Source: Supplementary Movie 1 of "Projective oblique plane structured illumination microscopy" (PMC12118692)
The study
The authors built a light-sheet microscope with structured illumination (POPSIM) that sweeps a patterned, tilted light sheet through a cell and sums the whole depth optically into one top-down 2D image. Nine raw images are computationally combined into each reconstructed frame.

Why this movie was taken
It tests the method on living cells. It shows live human U2OS cells expressing GFP-OMP25, a marker of the mitochondrial outer membrane (greyscale, brighter means more GFP). No treatment is described. Each frame is a sum projection along z, so structures at different heights overlap. The stated imaging rate is 2.2 Hz; the matching still figure uses a two-frame average. The printed clock reads 0.00 s in the first frame and 17.10 s in the last; the text mentions 100 timepoints, which does not obviously match this clock, so parts may be repeated or cut. Left: full view, scale bar 10 µm. Later frames add two white boxes, which appear to be magnified at right, with a white arrowhead in the upper panel. The authors note that stripes near image edges can be artifacts.

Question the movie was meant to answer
What, if anything, do mitochondria across the cell do over seconds, and how much detail of them can be seen?

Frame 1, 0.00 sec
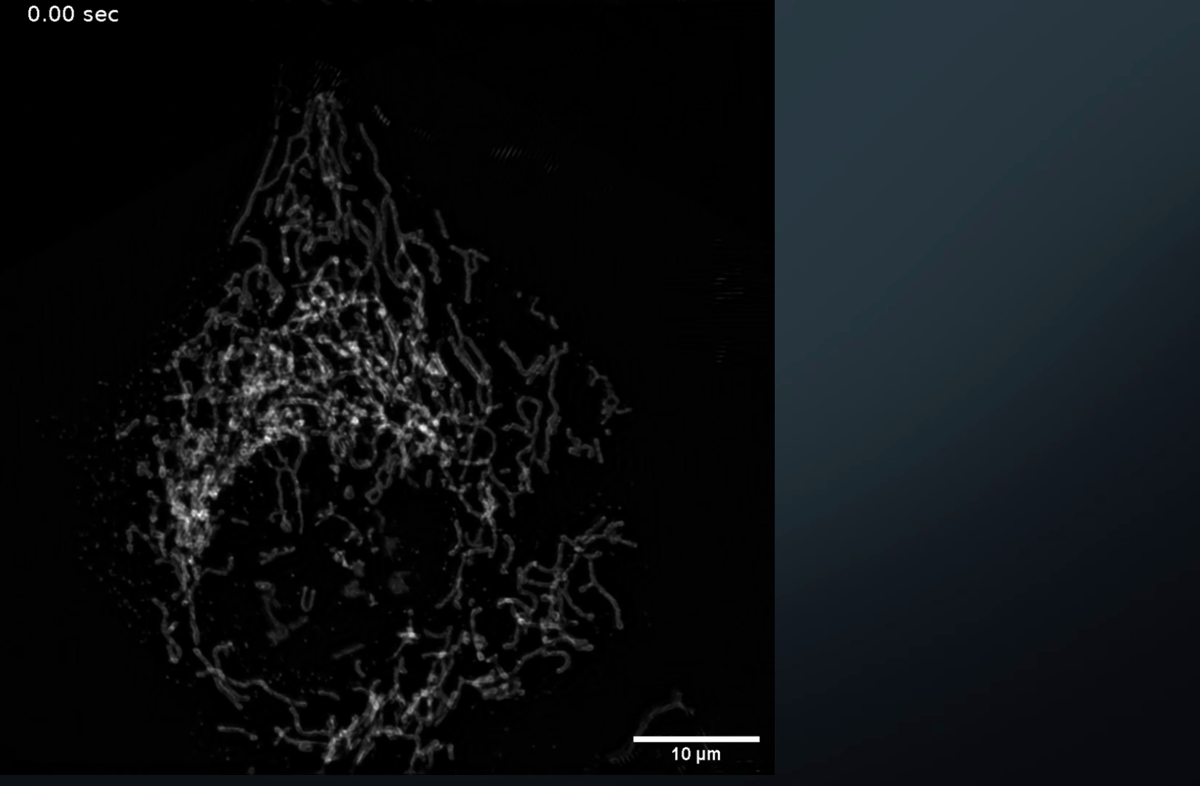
This U2OS cell spreads its mitochondria through the cytoplasm as a partly connected population of tubules, outlined here by GFP-OMP25, a tail-anchored protein in the outer membrane. From other work, kinesin and dynein haul mitochondria along microtubules, while actin and ER contacts also shape and hold them. Drp1 constricts and divides tubules, often where ER crosses them; mitofusins join outer membranes and OPA1 the inner ones. The balance sets how far mitochondria share contents and how they are distributed. The movie asks which of these behaviours shows within seconds in an unperturbed cell; a surface marker can reveal shape and movement, but not membrane potential or ATP output.

At this moment the cell keeps most mitochondria crowded against one side of the nucleus, the large, mostly empty oval, probably around the microtubule-organising centre. Long tubules converge into the tapering extension, probably along bundled microtubules, and sparser curved or branched ones occupy the opposite flank. The many elongated tubules among shorter pieces argue against wholesale fragmentation. The few mitochondria within the nuclear outline must lie above or below it, since depth is summed; likewise, crowding brightens overlaps, and crossings need not be junctions. Movement, fission and fusion cannot be judged from one frame.

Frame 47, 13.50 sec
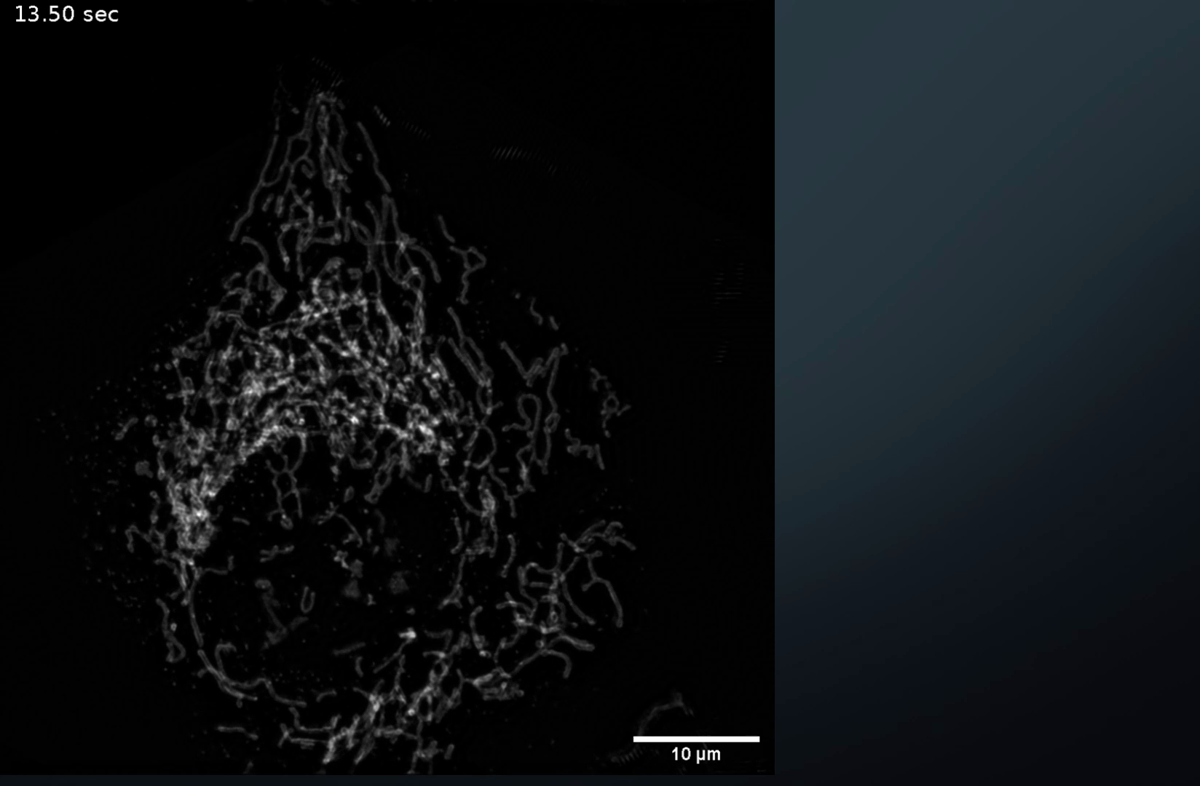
Over 13.5 s the cell keeps its mitochondrial layout while individual tubules bend and shift locally, by roughly a micrometre or less where they can be followed. The dense perinuclear population, the strands in the tapering extension and the branched group on the opposite flank all stay in place, so most mitochondria are probably held by cytoskeletal and ER contacts while motors, cytoplasmic fluctuations or their own elasticity deform them.

The paired tubules overlapping the nucleus change clearly: they draw up slightly and bow together until they look cross-linked. Beyond the crowd's other end, a T-shaped mitochondrion buckles into a bent, forked form near a short neighbour. Such gradual remodelling fits motor pulling against tethered points, though no motor is labelled here.

At the nuclear rim, a small U-shaped mitochondrion abruptly loses the link to one arm at about 3.6 s, and the arm stays apart as a short rod. This is a candidate division, although a link tilting out of the projection or neighbours merely separating could look the same. The new contacts over the nucleus could precede fusion, but tubules at different heights would look alike. Neither fusion nor fission is proven, and the lasting long tubules argue against widespread fragmentation.

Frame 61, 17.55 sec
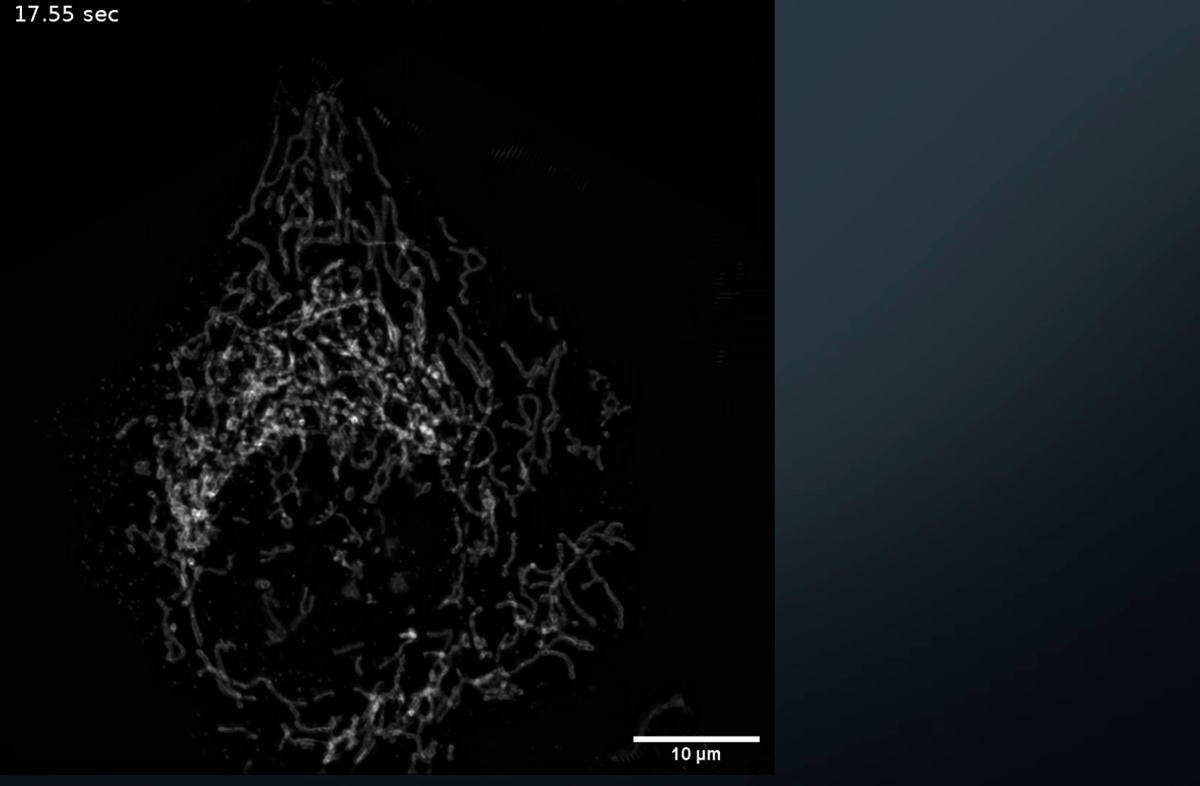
The cell keeps its mitochondria largely anchored for another 4 s, and most changes are local bending rather than long-distance transport. The tubules that can be followed outside the crowd shift by less than about a micrometre. In other cells, motor-driven runs often reach 0.1-1 µm/s, so sustained runs are rare here, although short tugs would fit.

One mitochondrial cluster at the nuclear rim begins to push out a faint, thin stub, reaching roughly 1 µm. The tip gains about 0.2 µm each second while the cluster stays in place, so membrane is probably being drawn out of an anchored parent.

The paired tubules overlapping the nucleus remain pinched together while their limbs splay into an open, roughly X-shaped figure around a small central loop. Lasting contact during this reshaping makes a brief chance crossing less likely and suggests tethering or a true junction. It still does not prove fusion, because depth is summed and no matrix mixing is measured.

Deeper over the nucleus, a small U-shaped mitochondrion opens, one arm looking longer and straighter, probably through pulling, elastic relaxation or a tilt into the projection. The long tubules in the extension and along the nuclear edge persist, with no clear fission.

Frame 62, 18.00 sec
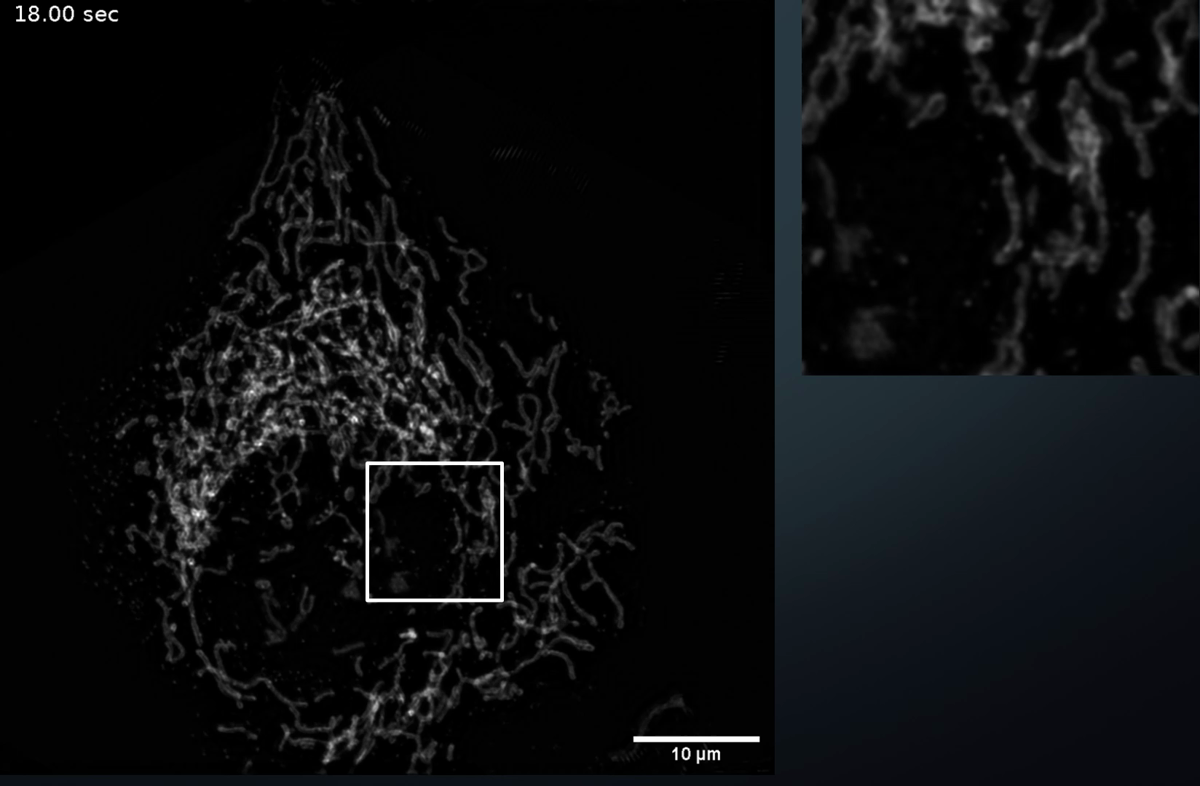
The mitochondria do not visibly rearrange over this 0.45 s: the perinuclear crowd, the strands in the extension and the tubules over the nucleus all hold their form. At this timescale the network is effectively still, so the bending noted earlier accumulates over seconds.

The magnified nuclear flank now shows how these mitochondria are organised. Short and medium tubules, many with paired edges or looped ends, fit GFP-OMP25 coating the outer membrane around an unlabelled interior. Along the nuclear rim, two tubules lie nearly end to end across a gap of about half a micrometre or less, so the rim on this side is lined by separate segments more than by one long tubule. They could be products of an earlier division or simply neighbours; no division is seen here. Beside them, a curved tubule reaches a compact, brighter cluster, where contact, fusion or overlap in depth would look alike.

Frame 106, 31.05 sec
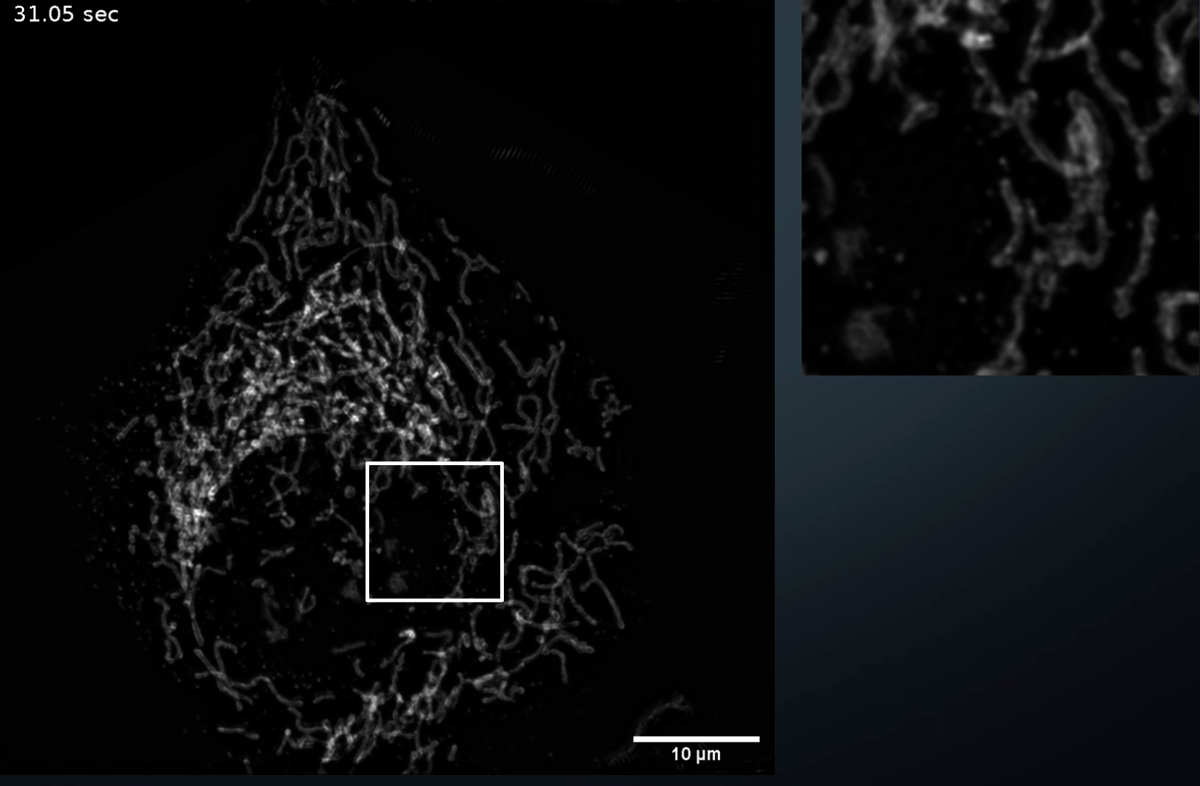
A mitochondrial cluster at the nuclear rim pushes out a thin, straight tubule and then takes part of it back during these 13 s, while the cell's overall layout holds. The tubule leaves the cluster beside the two end-to-end rim segments. It lengthens at about 0.2 µm/s to roughly 2.6 µm by 25-26 s, then shortens at about 0.3 µm/s to some 1.5 µm by 31 s. In other cells, KIF5B extends and retracts such tubules along microtubules (PMC7478960), and in U2OS cells mitochondria can follow growing microtubule tips (PMC4538849). Either would fit the steady advance; motor release or microtubule shortening could cause the retreat. Neither is labelled, and tilt could hide part of so thin a tube.

Nearby, the lower rim segment bends its tip toward the same cluster, and a short rod comes to lie against the flank of the upper segment at about 23 s, later bridging toward the cluster. Such contacts could lead to mitofusin-driven fusion, but overlap in depth could give the same picture.

Over the nucleus, a small looped mitochondrion opens into a three-pronged form, and the X-shaped figure reshapes around its loop. The perinuclear crowd also reshuffles locally: a strand arching across it becomes less distinct, probably through bending or shifting overlap.

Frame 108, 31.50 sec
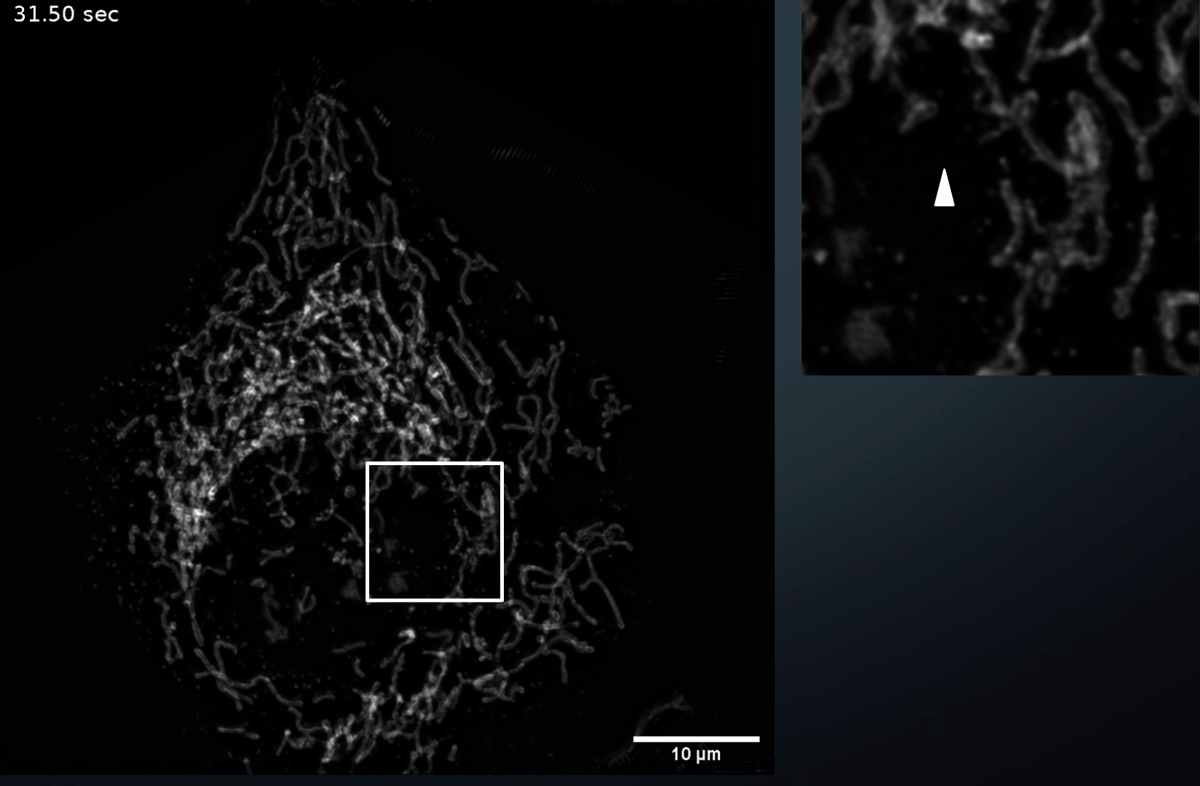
One mitochondrion at the rim may be starting to push out a thin branch, while the rest of the cell's network holds still over this 0.45 s. Where the curved tubule meets a small ring-shaped mitochondrion, a faint side arm becomes distinct and reaches perhaps half a micrometre further over the nucleus, toward the area the authors now mark with the arrowhead. The ring is opening at the same moment, so the arm could be membrane drawn from it or one of its limbs swinging free.

If this is real growth, about 1 µm/s would fit a kinesin or dynein pulling a narrow membrane tube from an otherwise anchored mitochondrion. In other cells, KIF5B draws out such tubules along microtubules, and they can go on to fuse with neighbours (PMC7478960). With so faint an arm and a single step, a thin tubule tilting into the projection, or signal fluctuation, could look the same.

The gap between the two rim segments, their neighbouring cluster and the three-pronged mitochondrion over the nucleus are unchanged, so no fission or fusion is evident.

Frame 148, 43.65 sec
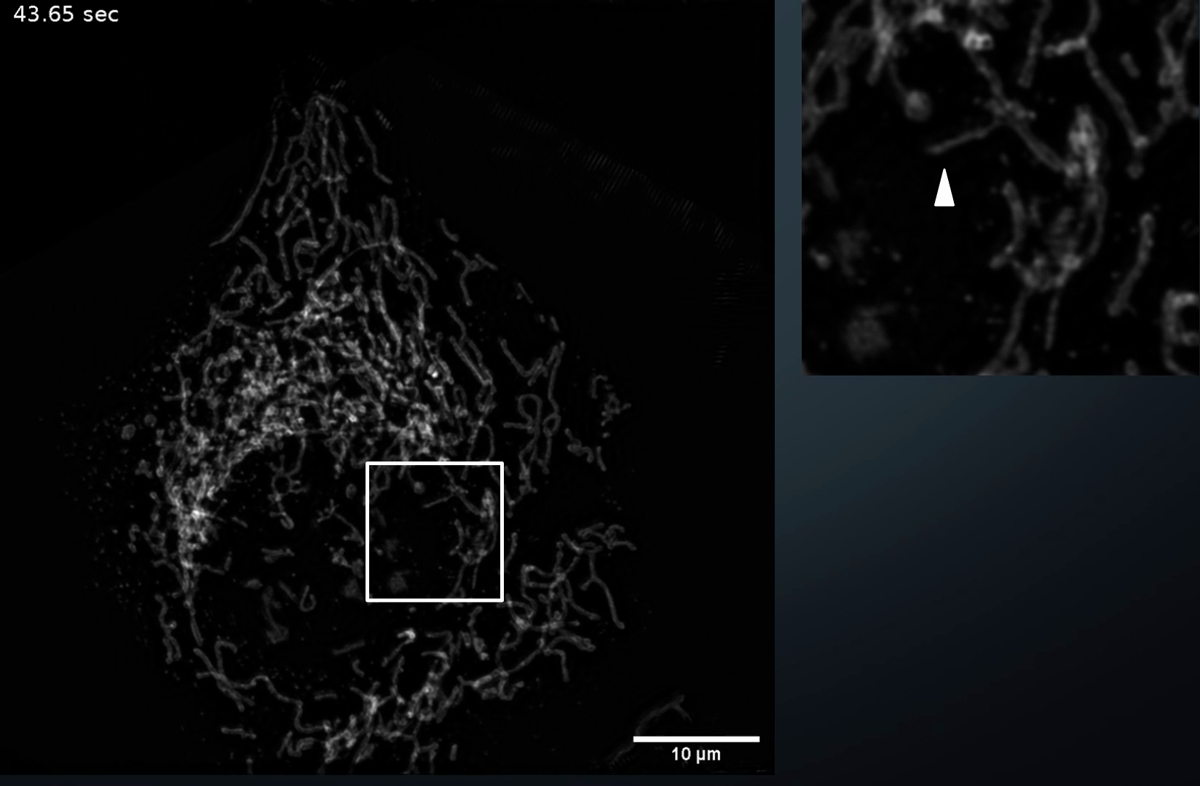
A mitochondrion on the nuclear rim does send out a thin branch, firming up the last note's tentative reading. From the end of the curved tubule, where the small ring has opened, the branch lengthens across the nucleus until about 42 s, reaching roughly 3.2 µm, then draws back by about 0.5 µm. After a fast first second its tip advances at a nearly constant 0.2 µm/s, so the 1 µm/s suggested from one step applies only to the onset, when the opening ring may have supplied part of the arm. The progressive advance makes flicker unlikely and tilt less likely. With its base anchored, the straight branch is probably pulled by motors along a microtubule or follows a growing microtubule tip, since growing microtubules in cells often advance at a similar rate. Motor release or microtubule shortening could explain the recoil.

The partly withdrawn tubule of the rim cluster also grows again, by about 1 µm in the first 4-6 s, then creeps to about 2.7 µm, so such protrusions are reversible. Near the branch's tip, a small irregular mitochondrion rounds into a compact body on a faint stalk, but the two do not visibly join. These protrusions could seek fusion partners or extend the network; no clear fusion or fission occurs, and the cell-wide layout holds.

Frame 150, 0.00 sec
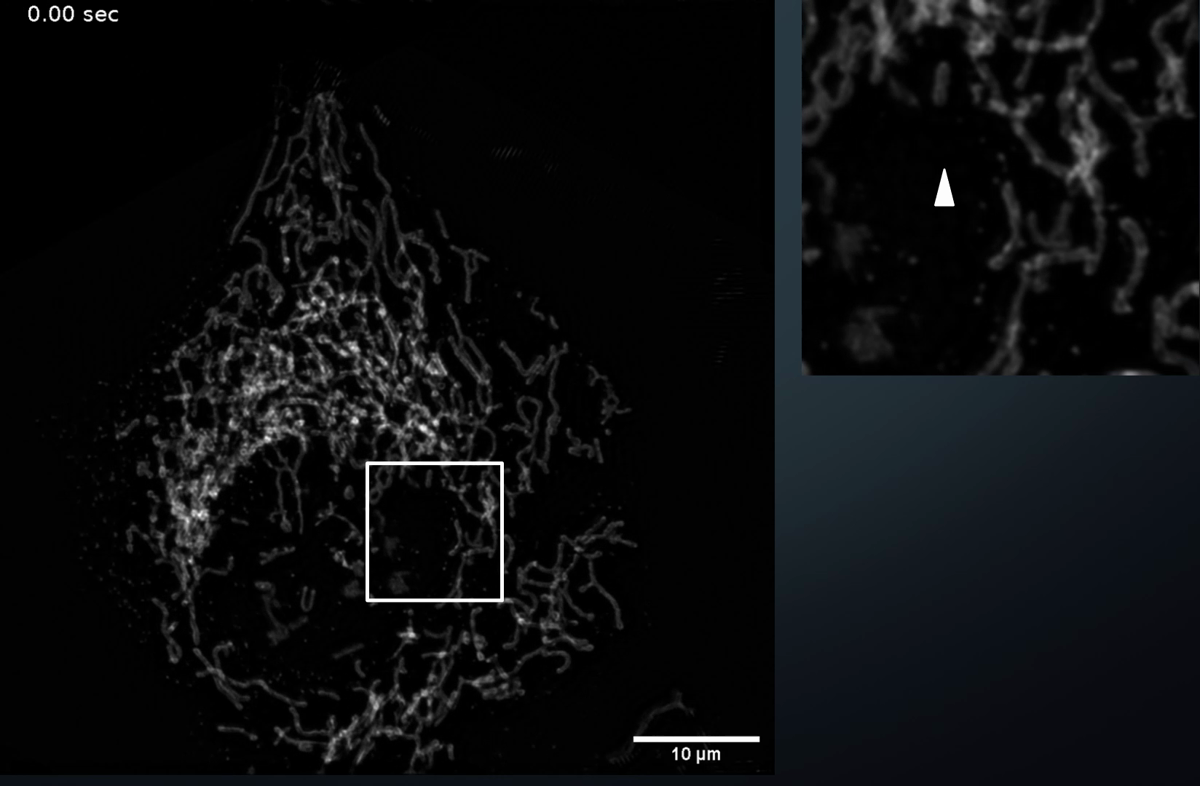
The clock has returned to zero, so the cell has not withdrawn its new branch; the movie is replaying. Setting this start against 43.65 s gives the net change: the mitochondria keep their cell-wide arrangement while individual tubules change shape and add thin extensions.

At the start, no mitochondrion reaches the arrowhead and no second thin tubule runs down the rim, so both protrusions are gains within the sequence. This agrees with motor pulling from anchored parents, although no motor is labelled. The lower rim cluster, compact by the end, begins as a U-shaped mitochondrion above a nearly straight crossbar. It therefore probably forms by bending and gathering of existing tubules, with fusion or overlap in depth still possible. A neighbouring C-shaped tubule later straightens, and the two nearly parallel tubules over the nucleus later become a looped figure. Such relaxation and bending need no fission or fusion, and neither is demonstrated.

